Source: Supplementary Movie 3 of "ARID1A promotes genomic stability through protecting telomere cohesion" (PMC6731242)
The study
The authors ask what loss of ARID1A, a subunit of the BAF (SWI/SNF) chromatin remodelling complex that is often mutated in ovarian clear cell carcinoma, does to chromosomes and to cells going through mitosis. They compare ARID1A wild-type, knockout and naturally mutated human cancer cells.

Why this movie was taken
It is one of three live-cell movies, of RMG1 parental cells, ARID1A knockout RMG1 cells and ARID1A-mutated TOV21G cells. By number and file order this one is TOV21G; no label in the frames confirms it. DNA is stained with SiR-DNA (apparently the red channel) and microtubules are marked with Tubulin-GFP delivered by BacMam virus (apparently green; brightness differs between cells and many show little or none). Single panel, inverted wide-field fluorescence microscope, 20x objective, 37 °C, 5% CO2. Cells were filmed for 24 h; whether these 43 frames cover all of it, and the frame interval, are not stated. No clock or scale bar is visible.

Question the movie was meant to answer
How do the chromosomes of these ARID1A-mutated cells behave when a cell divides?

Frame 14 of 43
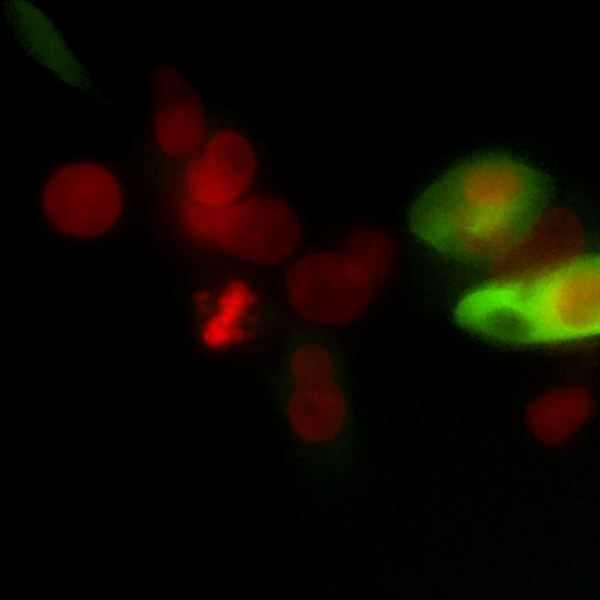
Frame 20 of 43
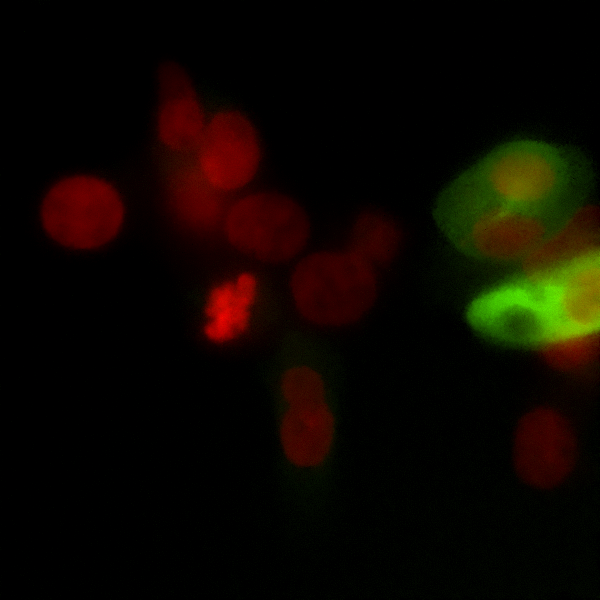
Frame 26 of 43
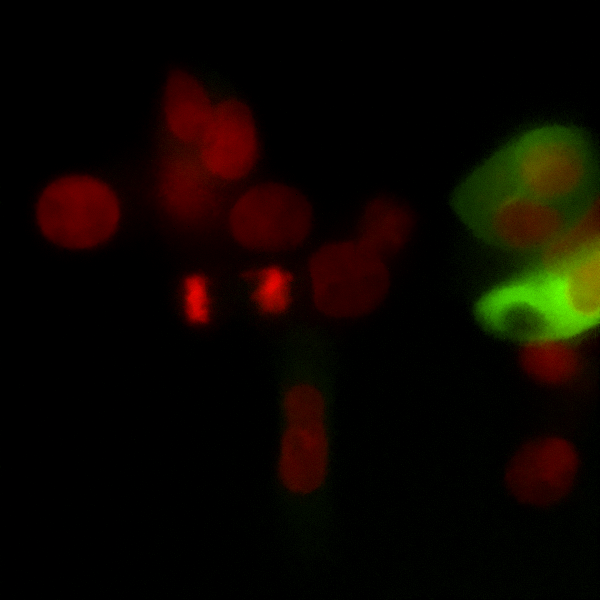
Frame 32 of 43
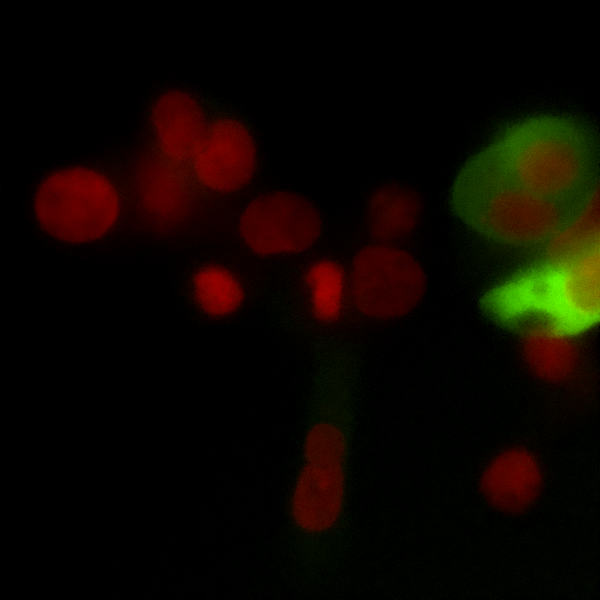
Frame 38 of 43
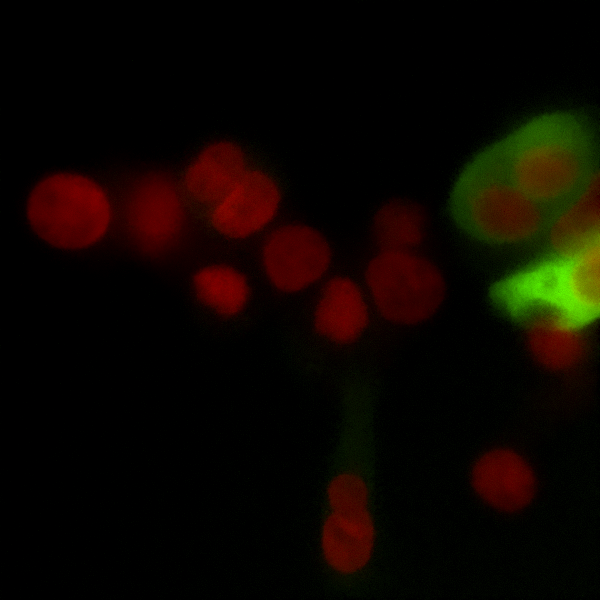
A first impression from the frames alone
The lingering DNA connections run along the rim of the former plate, leaving the middle clear. At frame 25 the SiR-DNA strands run mainly along the edges of the gap and the centre looks dark. The earlier joins at frame 24 were also at the edges. By frame 26 the remaining trailing DNA belongs almost entirely to one set. In other human cells, long chromosomes tend to sit at the plate rim, where their arms trail. The pattern therefore leans toward trailing arms or arm/telomere linkages, and away from random merotelic laggards or a central centromeric bridge. It matters because arm or telomere entanglement and cohesion faults are different routes by which BAF loss might act. A tilted, ring-shaped plate seen in projection could also give bright edges and a dark centre.

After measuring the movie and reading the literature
DNA strands between separating chromosomes, not all at edge
In the one ARID1A-mutated cell filmed, one thin DNA strand runs along the edge of the gap between the separating chromosomes and a second crosses nearer the middle, so this cell does not show connections confined to the rim, and the paper already prints this moment as its example of a bridge or laggard.

The tests that would decide this question, depth-resolved imaging with centromere and telomere markers over many divisions, cannot be run on these movies. What follows rests on one mutant cell and five comparison anaphases, three of those judged by eye.

DNA does linger in the gap when this cell pulls its chromosomes apart. At frame 25 a thin strand follows the upper edge, at 0.8-0.9 of the half-width, well above background. One frame later a spur remains on the right-hand set only, and it is pulled in by about frame 28.

The rim-only pattern is not there. One of the two strands is internal: it leaves the middle of the left set and runs obliquely to an intermediate position on the right. Only one of the two edges carries a strand, and the lower edge is the dimmest zone, 10.2 against 18.6 for the centre third. At frame 24 the dark hole is off-centre with a broad join below. In the first reader's favour, the upper edge zone is the brightest (28.4), and mid-gap the edge strand is over twice the inner one.

The comparisons cut both ways. The ARID1A-knockout anaphase has its strongest strands through the centre and only a weak one at the edge. Yet some edge material is visible in every anaphase: a spur on one set of a wild-type cell whose gap is otherwise empty, a one-edge join with a dim middle in a second wild-type cell, a spur in the STAG1-rescued cell and a single strand near one edge in the STAG1-mutant cell. Edge trailing may therefore be general. It is not specific to ARID1A loss in this sample.

I read these as ordinary bridges or trailing arms at mixed positions, seen in one wide-field plane. That is seen as to position; the cause is untested. Projection cannot separate arm, telomere and kinetochore origins. SiR-DNA itself can entangle chromatids, mainly outside centromeres, under imaging light (PMC10509460), and the doses here are unstated.

The paper already shows this event. Fig. 3l is the same cell printed upside down; its 0:48 panel is frame 25, with an arrow on the edge strand, implying 2 minutes per frame. The text calls such structures bridges or lagging chromosomes and, in knockout cells, links them to telomeres by TRF1 staining. Nothing I read there maps strands to rim or centre, and this cell gives no basis for adding a rim rule. The Supplementary Figure pages were read by legend only.

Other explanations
1. A true rim tendency of trailing arms, in any cell. For: edge material in 6 of 6 anaphases. Against: inner strands in 2 of 6, one of them the brightest in its cell (KO). Mostly judged by eye in projection. About 15%.

2. Tilted or ring-shaped sets in projection. For: single plane, and wild-type SM1 frame 61 also shows an edge join with dimmer middle. Against: a uniform ring would give two matched edges. May explain part of frame 24; about 10% as the main account of frame 25.

3. Dye-induced entanglement: SiR-DNA plus imaging light gives severe, mostly non-centromeric bridges in other human lines (PMC10509460). A cause, compatible with any location. Against: one wild-type cell filmed with the dye separated without a strand across the gap, and the paper's fixed-cell counts are higher in mutants. Dye and light doses are not stated. About 25% as a contributor.

4. Merotelic laggard for the inner material: untestable without kinetochore marks; about 15% for that strand.

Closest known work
Nearest: PMC6731242 (source; passages read, Figs 3 and 5 viewed): same cell, same frame, called bridge or lagging chromosome; TRF1 on bridges in KO cells. Left as new: only the placing of the strands across the plate, and in this cell that does not support a rim rule.

PMC10509460 (opened, passages): SiR-DNA induces severe anaphase bridges, mainly non-centromeric, in RPE-1, DLD-1, HeLa and U2OS. Same dye; different cells; no rim mapping in the passages read.

PMC9300461 (opened, passages): peripheral chromosomes missegregate more often. Whole chromosomes and nuclear or prometaphase position, not anaphase arm strands.

PMC9688425 (opened, passages): review; larger chromosomes are often peripheral and harder to biorient. No bridge positions in the passages read.

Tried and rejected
Needed but impossible here: z-stacks, centromere and telomere markers, many anaphases. Axis-aligned gap profiles were made for TOV21G, KO and one wild-type cell only; SM5, SM6 and the second wild-type cell were judged by eye. The first script stopped at KO frame 41, where two sets were not found at its threshold; KO frame 40 and wild-type frames 44-45 were re-run in a check. Tubulin was tried for spindle tilt but is too faint in this cell. A neighbour-sharpness proxy for focus was confounded by neighbours moving through the box. Title and abstract searches found no paper mapping anaphase bridges to rim or centre; limited, not proof of absence. An earlier draft of this report counted 0 repeats and called the wild-type cell simply clean; on recheck SM6 can pass as edge-only and that wild-type cell carries an edge spur on one set.

